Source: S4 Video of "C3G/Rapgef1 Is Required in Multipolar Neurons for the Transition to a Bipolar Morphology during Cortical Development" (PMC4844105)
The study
The authors delete Rapgef1, which encodes C3G, an activator of the small GTPases Rap1A and Rap1B, in mouse cortex at different stages of neuron development, and examine neuron shape, migration and cortical layering.

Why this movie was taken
It is the deletion condition for young neurons; a matching movie uses wild type brains. E13.5 Rapgef1 flox/flox brains were electroporated ex vivo with pTα-Cre, pTα-LPL-LynN-EGFP and pTα-LPL-H2B-mRFP, then cut into 300 µm slices. The Tα1 promoter is active in early postmitotic neurons. Cre removes the floxed gene and switches on both labels: LynN-EGFP (green) outlines cells and their processes, H2B-mRFP (red) marks neuronal nuclei. Single panel, confocal maximum projection of 10 planes 8-10 µm apart. Imaging began 30 h after transfection (t = 0), with one image every 30 min for at least 20 h. No clock is printed. The arrow points to the pial surface (up); the ventricular side is down. Scale bar 20 µm.

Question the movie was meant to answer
How do the shape, processes and position of young cortical neurons change over time when Rapgef1 is deleted in them?

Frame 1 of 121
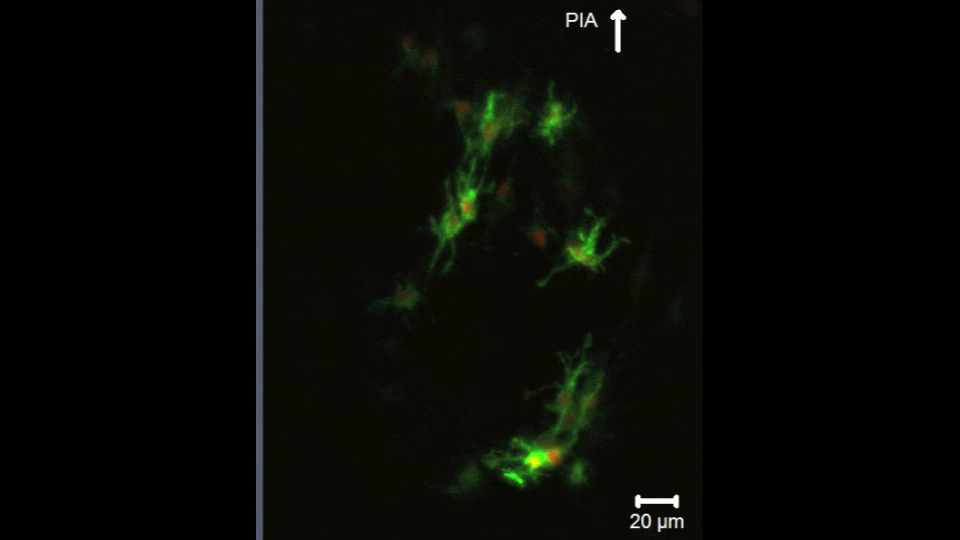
These are young cortical neurons, born near the ventricle and due to travel to the cortical plate beneath the pia. Normally a newborn neuron first passes through a multipolar stage, extending and retracting several processes. One of these usually elongates first as the axon, sideways or toward the ventricle; the others then give rise to a pia-directed leading process, and the bipolar neuron migrates radially, trailing its axon (PMC4389351). In other studies Rap1 supports this switch, partly by bringing N-cadherin to the cell surface (PMC4231986). C3G activates Rap1, so deleting Rapgef1 just after neurons leave the cell cycle asks whether they themselves need it to polarize and migrate.

Thirty hours after transfection, the labelled neurons have expressed Cre and switched on both reporters, although some C3G protein may persist. Many look multipolar: LynN-EGFP outlines several processes around H2B-mRFP nuclei, and one isolated neuron sends branches sideways, toward the pia and toward the ventricle, some about 20 µm long, with a second nucleus touching its soma. Others lie in groups roughly aligned with the pial–ventricular axis, with processes pointing both ways, but the projection overlays neighbours and hides which process belongs to whom. Multipolar shape is normal at this stage, so this frame alone shows no defect; the test is whether these neurons polarize and advance.

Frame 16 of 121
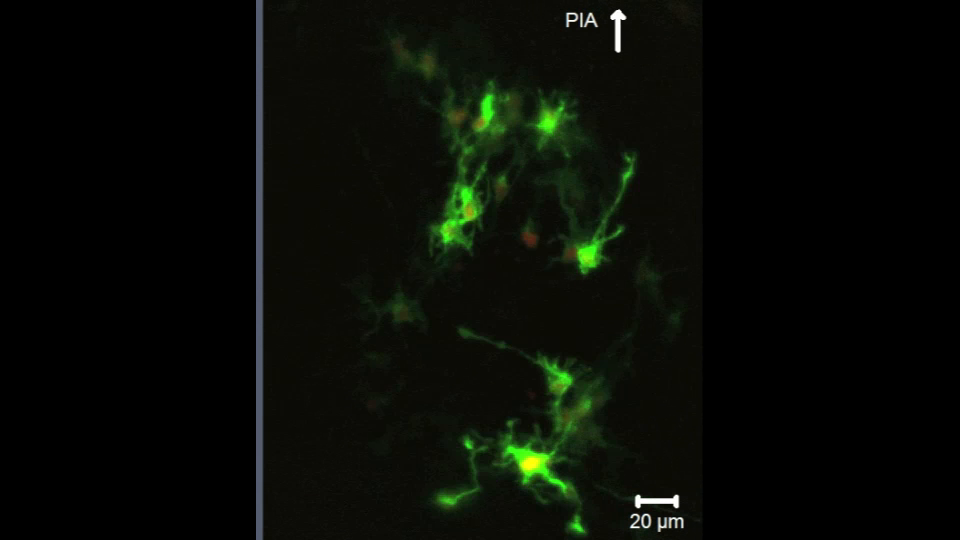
Over about 3 h, the neurons rebuild their processes but hardly move their cell bodies. They can still grow long processes, so the machinery for extension works, but few processes keep a stable direction. The isolated neuron comes closest to polarizing: it loses its ventricle-directed branch and lengthens one pia-directed process to about 50 µm, yet its soma does not follow. A neuron nearer the pia sends up a thin process of similar length that is gone by now, by retraction or by leaving the imaged depth. In the lower group, one neuron loses a pia-directed oblique process and within about 1 h grows another of about 50 µm from its opposite side, again leaning obliquely toward the pia. Its brightly labelled neighbour stays highly branched.

Such searching is also normal in multipolar neurons, so this is not yet a defect. Weak Rap1-dependent stabilization of a chosen process could contribute. Brighter LynN-EGFP, probably accumulating reporter, may make thin branches easier to see.

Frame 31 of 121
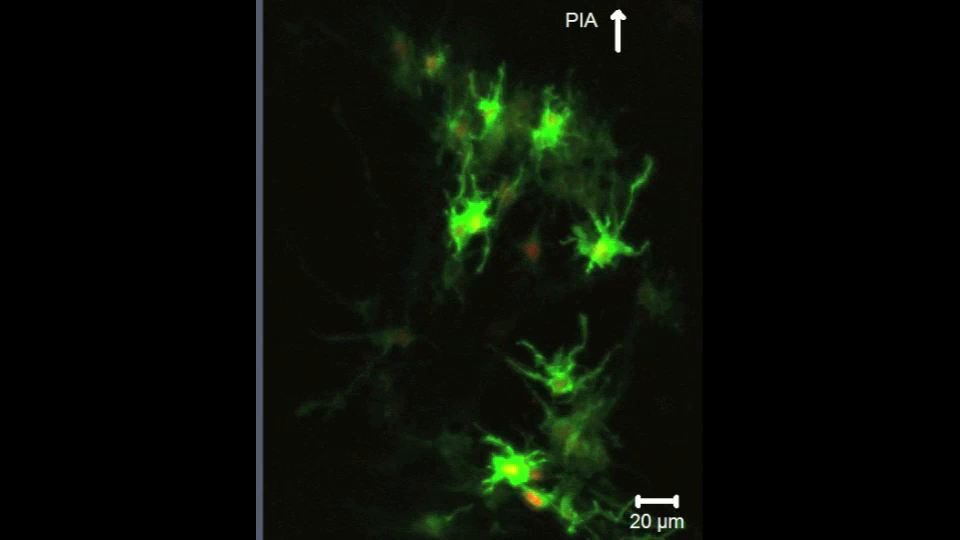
The neurons now dismantle processes that looked like leading processes and return to a branched, multipolar form, so choosing a direction is reversible. The lower-group neuron shortens and thickens its long oblique process within about 1 h, loses it, then spreads several shorter branches around a stationary soma. The isolated neuron keeps its pia-directed process and briefly swells at its base, as before somal translocation. Its soma shifts only about 8 µm, mostly sideways, and sprouts new branches.

The brightest neuron withdraws its long branches and rounds up with short ones; the elongated H2B-mRFP nucleus now beside it probably belongs to a neighbour entering the imaged depth. A dim neuron extends a process over 50 µm toward the ventricle while its soma slips about 10 µm that way.

Growth therefore works, but in the bright neurons no process is both kept and followed by its soma; only the dim neuron's soma moves toward its own long process, away from the pia. This fits weak Rap1-dependent adhesion, though wild type multipolar neurons also switch processes.

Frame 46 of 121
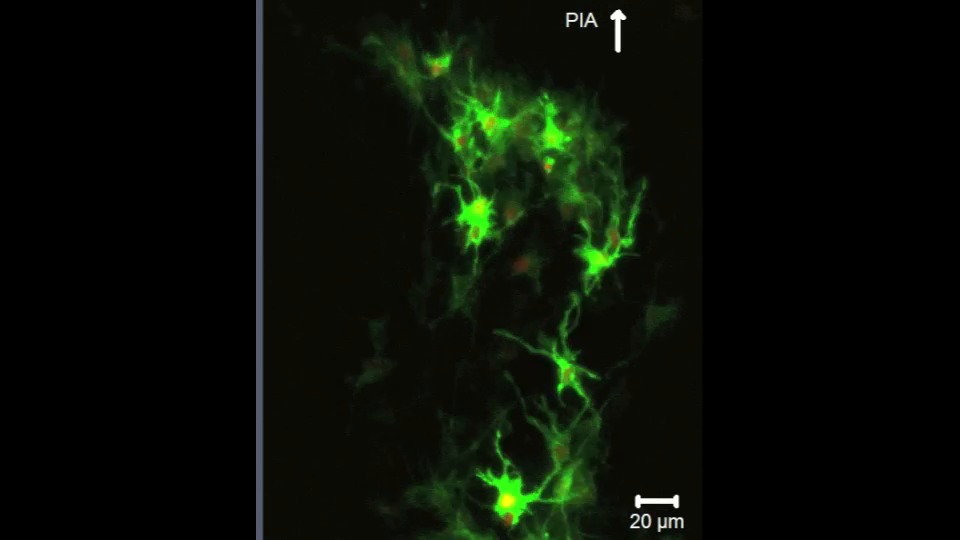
The neurons keep searching, but one of them converts growth into a small advance and then fails to stay bipolar. Over about 2.5 h, the lower-group neuron gathers its branches onto a thick pia-directed stem, its soma narrows, and the H2B-mRFP nucleus moves about 13 µm into that stem, most of it within 1 h. It then spreads again: a pia-directed process of about 40 µm coexists with a similarly long sideways branch and shorter ones. Nuclear pulling is therefore not abolished; commitment to one direction seems the weaker step.

The brightest neuron regrows a thin pia-directed process of about 30 µm, yet its soma shifts about 15 µm toward the ventricle. Many neighbours shift the same way by 5–10 µm, so slice drift probably explains most of this, not reverse migration. On the pial side of the isolated neuron another nucleus appears, making ownership of its long process uncertain. The dim neuron's long process is gone, by retraction or loss from the imaged depth. Nearer the pia, a compact body carrying both labels separates from the ventricular edge of a bright soma; it could be a fragment or an overlapping cell.

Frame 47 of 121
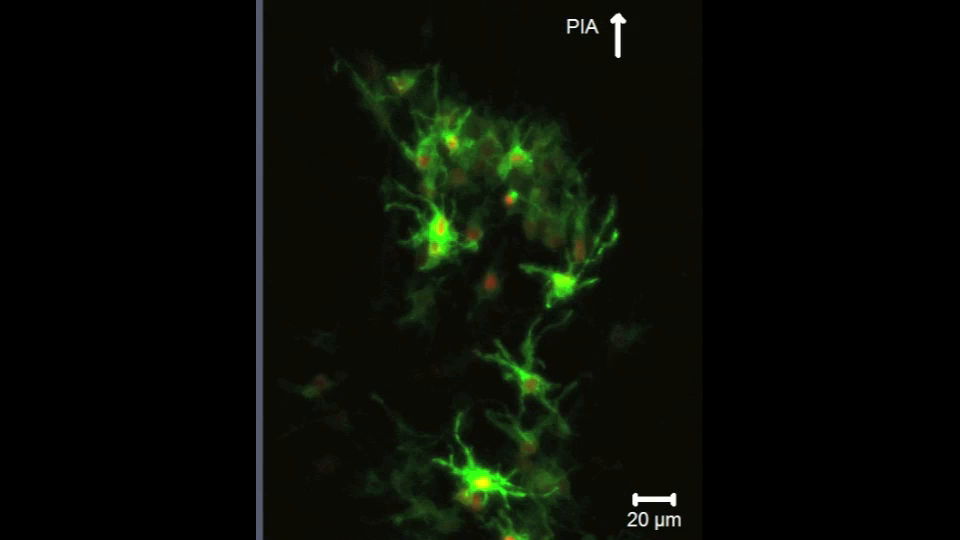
These neurons remain multipolar, and the apparent jump in their positions is not migration. Somata, dim nuclei and even the printed labels shift in a single step, and the tissue looks slightly shortened along the pial–ventricular axis, so the slice was probably repositioned or refocused; the true elapsed time may exceed one imaging interval.

Shape relative to neighbours is safer evidence. The isolated neuron loses its short pia-directed branch and now has prominent sideways ones. Its long process looks thin and beaded, perhaps because it is retracting or only partly in focus, and it now runs toward this soma, favouring this neuron as its owner. The lower-group neuron stays branched in several directions. The brightest neuron keeps a roughly 35 µm pia-directed process but gains longer sideways branches. Nearer the pia, another neuron's thick pia-directed stem has largely disappeared.

Several neurons therefore still lack a single stable leading process, consistent with weak Rap1-dependent polarization, although the change of view limits this comparison.

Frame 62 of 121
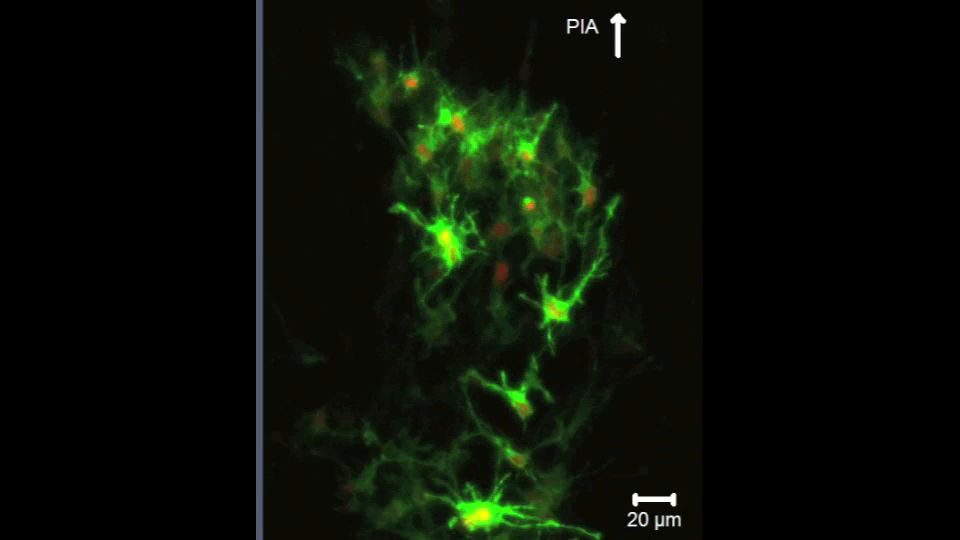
The neurons now diverge: some polarize, others lose their pia-directed process. The isolated neuron thickens its beaded process, which by now reaches about 60 µm. Part of the gain is probably stretch, because somata on the ventricular side shift 10–16 µm away from the pia while those nearest the pia barely move.

Against that drift, a dim H2B-mRFP nucleus at the edge of the upper cluster advances about 25 µm toward the pia in about 3 h, in two bursts with a pause between, below a thin process. If it is one cell throughout, nuclear translocation still works, and faster than the 2–4 µm/h typical of multipolar neurons (PMC4231986).

The lower-group neuron drops its ventricle-directed branches but keeps several pial-side ones. Its main process reaches the isolated neuron's branches, then shortens to a fork. A dim neighbour becomes spindle-shaped with a process of about 40 µm. The brightest neuron loses its pia-directed process and extends about 55 µm sideways.

Polarization is thus uneven rather than absent; residual C3G could contribute.

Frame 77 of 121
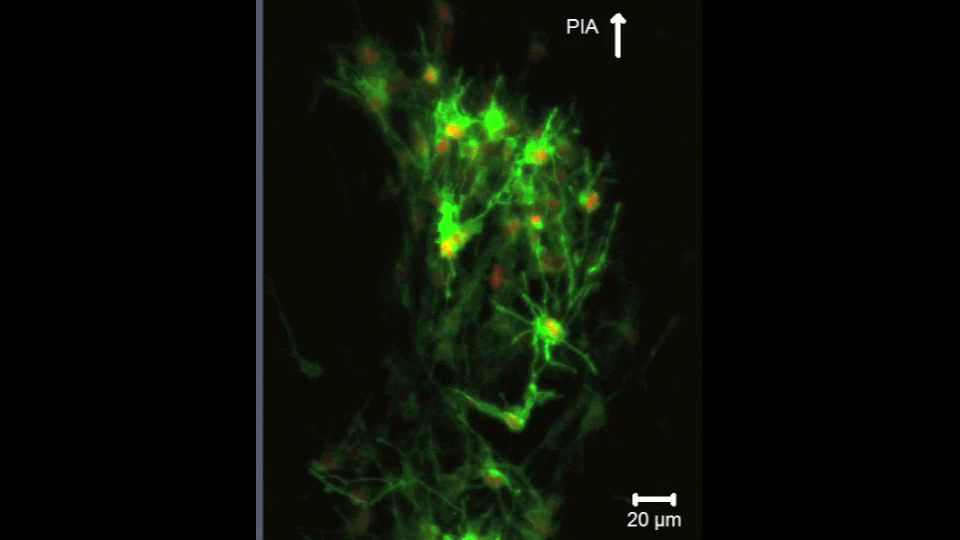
Choosing a direction still fails to hold here, most clearly in the isolated neuron. It first withdraws most other branches and gathers its cytoplasm into a thick pia-directed stem, becoming nearly bipolar. It then rounds up, and the stem gives way to a spray of thin processes, some aimed sideways or toward the ventricle. Its soma makes no net advance; the roughly 9 µm shift away from the pia resembles its neighbours' drift, which also carries the brightest neuron out of view on the ventricular side. In other work Rap1 stabilizes polarity partly through N-cadherin, so this collapse could reflect weak adhesion of the leading process.

Other neurons differ. In the upper cluster, a bright branched pair of overlapping cells trades sideways branches for a broad pial stem and a ventricle-directed process, while both nuclei stay behind. Nearer the pia, a compact soma forms a short pia-directed process. The lower-group neuron keeps two arms, one apparently meeting the isolated neuron's branch. Faint nuclei appear nearer the pia, through migration or entry into the imaged depth.

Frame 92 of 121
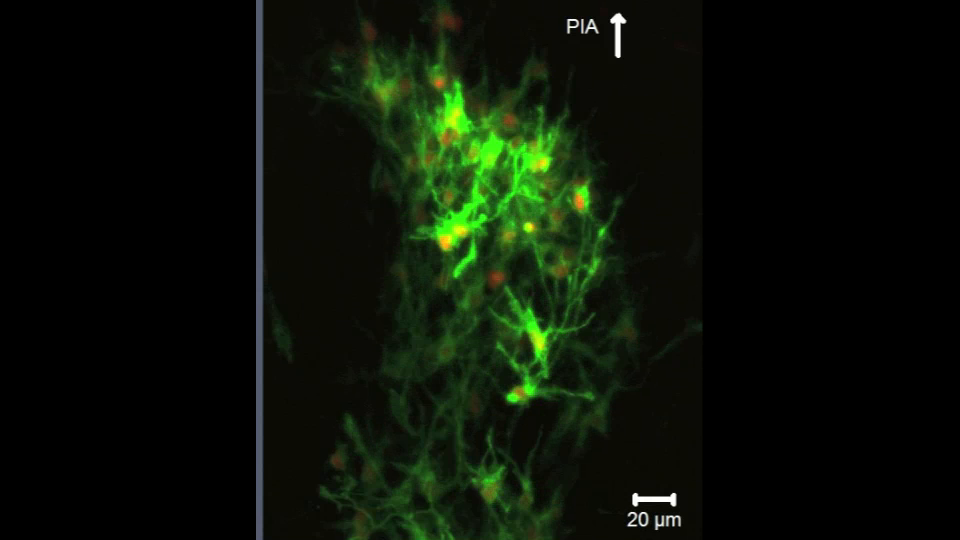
Nuclear translocation works here, but it ends in renewed branching rather than sustained migration. The lower-group neuron shows this best: its soma jumps about 15 µm toward the pia within about 30 min, along the arm that had reached the isolated neuron and against its neighbours' slight drift, leaving a short trailing process. It then stalls just below the isolated neuron, loses that trailing process and extends a sideways one of about 30 µm. Motor and cytoskeletal forces can therefore move the nucleus; holding the direction is probably the weaker step.

The isolated neuron becomes spindle-shaped with a thick pia-directed stem, yet keeps a sideways arm, and its soma shifts sideways and toward the ventricle, partly with drift. A neuron at the cluster's edge grows a pia-directed process of about 40 µm, then loses most of it without advancing. The bright pair in the upper cluster, its two nuclei now distinct, swaps branches around nearly stationary somata and ends by putting out a thick, roughly 25 µm process toward the ventricle.

This fits weak Rap1-dependent stabilization of the leading process, although pauses also occur in normal migration.

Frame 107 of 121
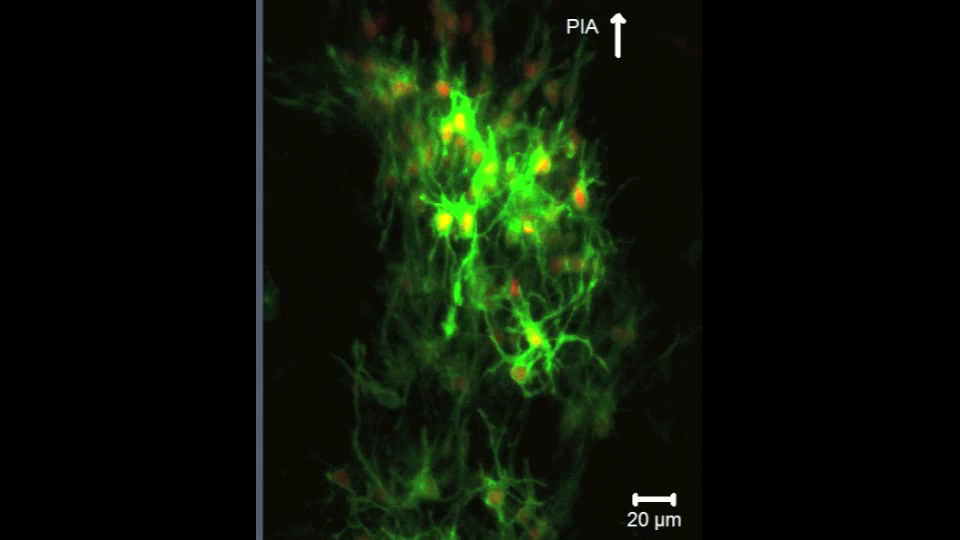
Dim neurons on the pial side of the upper cluster now become spindle-shaped and start to migrate. Over about 1.5 h one elongated H2B-mRFP nucleus advances roughly 27 µm toward the pia along a pia-directed process, and a neighbour advances about 9 µm, while a bright nucleus close by stays put, so drift does not explain it. If each is one cell throughout, directed translocation works in them. Their weak label might mean less or later Cre and more residual C3G, but this is a guess.

The bright pair instead lengthens its ventricle-directed process from about 25 to 50 µm, its swollen tip moving quickly, pausing, then moving again. The tip resembles a growth cone and the process could be an early axon, but no axonal marker shows this, and which cell owns it is unclear. One nucleus of the pair rises about 10 µm to lie beside the other, and pial-side branches persist.

The lower-group neuron's soma resumes its advance, by about 11 µm, while more ventricular neurons drift slightly the other way; some nuclei brighten meanwhile, so refocusing may contribute. The isolated neuron keeps a thick pial stem on a stationary soma. Sustained migration therefore still looks weak in these bright neurons, but not in every labelled cell.

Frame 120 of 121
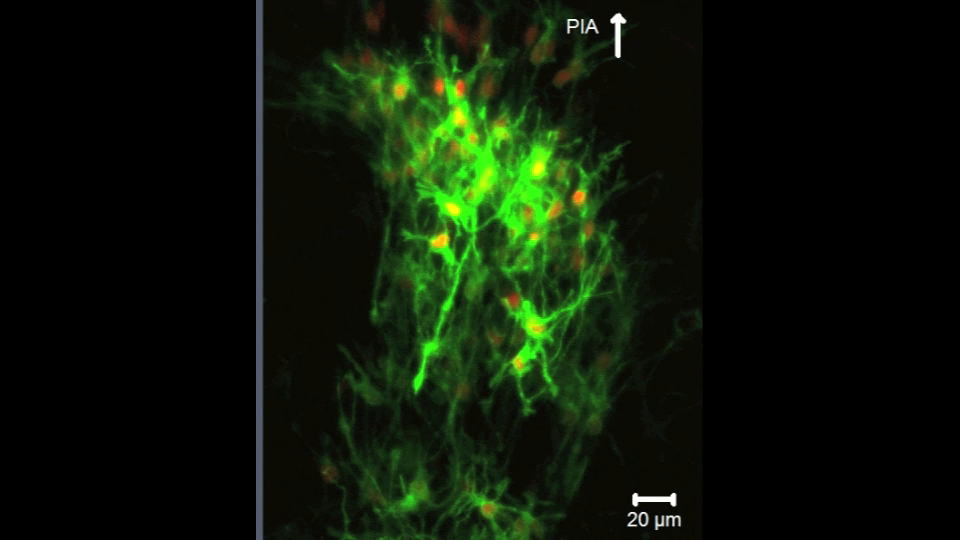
Dim neurons beyond the upper cluster keep migrating while the brighter ones grow processes without advancing far. Two spindle-shaped neurons move their elongated H2B-mRFP nuclei about 20 µm toward the pia behind pia-directed processes, as nearby bright nuclei mostly hold position; another advances about 8 µm and stops.

The bright pair comes apart. Its ventricle-directed process first pauses while its distal part thickens, then extends from about 50 to 80 µm in about 1.5 h behind a swollen, growth-cone-like tip. It seems to arise beside the upper soma, which shifts several µm obliquely toward the pia yet keeps a broad sideways arm. The other soma slips about 9 µm toward the ventricle and sprouts two short processes. An axon is plausible, but unproven without a marker.

The isolated neuron withdraws a sideways branch, keeps its oblique pial process and grows ventricle-directed ones; it and the lower-group neuron rise about 5 µm. In the upper cluster a pial process extends, then another nucleus appears near its base, by translocation or entry into the imaged depth.

Growth and nuclear movement therefore persist in these Cre-expressing neurons, and some cells do become bipolar. The bright neurons' poor commitment fits weak Rap1-dependent polarization, but only comparison with many wild type neurons can establish a defect.

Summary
These young cortical neurons, with Rapgef1 targeted by Cre, remodel their processes continuously, and the brightly labelled ones rarely commit to one leading process. In normal development, C3G–Rap1 signalling is thought to help a multipolar neuron stabilize a pia-directed process that its nucleus can follow. Each image is held for two or three frames, so one frame averages about 12 min and the movie spans about 24 h; the view change at frame 47 leaves a possible gap.

At 0–6 h, LynN-EGFP-outlined neurons extend and lose processes up to about 50 µm long around nearly stationary somata. At 6–12 h, the lower-group neuron makes one short nuclear advance, then branches again; a dim nucleus at the cluster's edge advances about 25 µm and stalls; the isolated neuron's pial process reaches about 60 µm, partly through tissue stretch. At 12–18 h, the isolated neuron becomes almost bipolar and collapses back, while the lower-group neuron jumps about 15 µm toward the pia and stalls. At 18–24 h, a bright pair extends an approximately 80 µm ventricle-directed process, and several dim spindle-shaped neurons advance roughly 15–40 µm toward the pia.

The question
The movie answers this partly. In the bright neurons, processes grow, branch, retract and change direction, and a multipolar form persists or returns (frames 1, 31, 62, 92 and 120). Their nuclei move in separate steps: the lower-group soma gains about 26 µm toward the pia over the last 8.5 h, near 3 µm/h and within the 2–4 µm/h reported for multipolar neurons (PMC4231986). Dim neurons nearer the pia do become bipolar and migrate (frames 100–120), so polarization is uneven, not absent.

In the matching wild type movie, the one neuron that can be followed throughout grows a single trailing process to over 100 µm by 12 h, keeps it to the end, and moves its soma about 55 µm toward the pia in 22.5 h, although its pial side also rebranches. No followed bright neuron here shows that combination, but one chosen cell is a weak control. Elsewhere, C3G mutant neurons arrest as multipolar cells (PMC4231986), while C3G knockdown at E14 left entry into the cortical plate intact and RapGEF2 was needed instead (PMC4164783).

Slice drift, the frame 47 view change, crowding and uncertain cell identity limit measurements of position. Residual C3G is possible, and loss in each cell is not shown.

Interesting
1. Dim neurons migrate past bright ones that stay branched (frames 100–120). Weaker label could mean less or later Cre, greater depth or a different birth time. Movement is fairly clear; the cause is a guess. Test by staining C3G in the same cells after imaging.

2. A ventricle-directed process with a growth-cone-like tip grows while the pial side stays branched (frames 92–120). An axon before a leading process is the normal order (PMC4389351), but loss of C3G or Rap1 impairs axon formation in other work (PMC10912816), so an axon here would suggest residual or bypassed C3G. Outgrowth is clear; identity is uncertain. Test with TAG-1 or SMI312 staining and sparse labelling.

3. The lower-group neuron's process appears to meet the isolated neuron's branches before its soma jumps along it (frames 62–92). Contact could provide traction or guidance. Confidence is low, because projection can create false contacts. Test with high-resolution two-colour stacks and by cutting the contacting process.

4. A compact, roughly 5 µm body carrying both labels separates from a soma near the pia (frames 36–46) and persists for about 15 h. It could be a dying neuron, a fragment or a partly imaged cell. Confidence is low. Test with a live caspase-3 reporter, comparing deleted and wild type neurons.

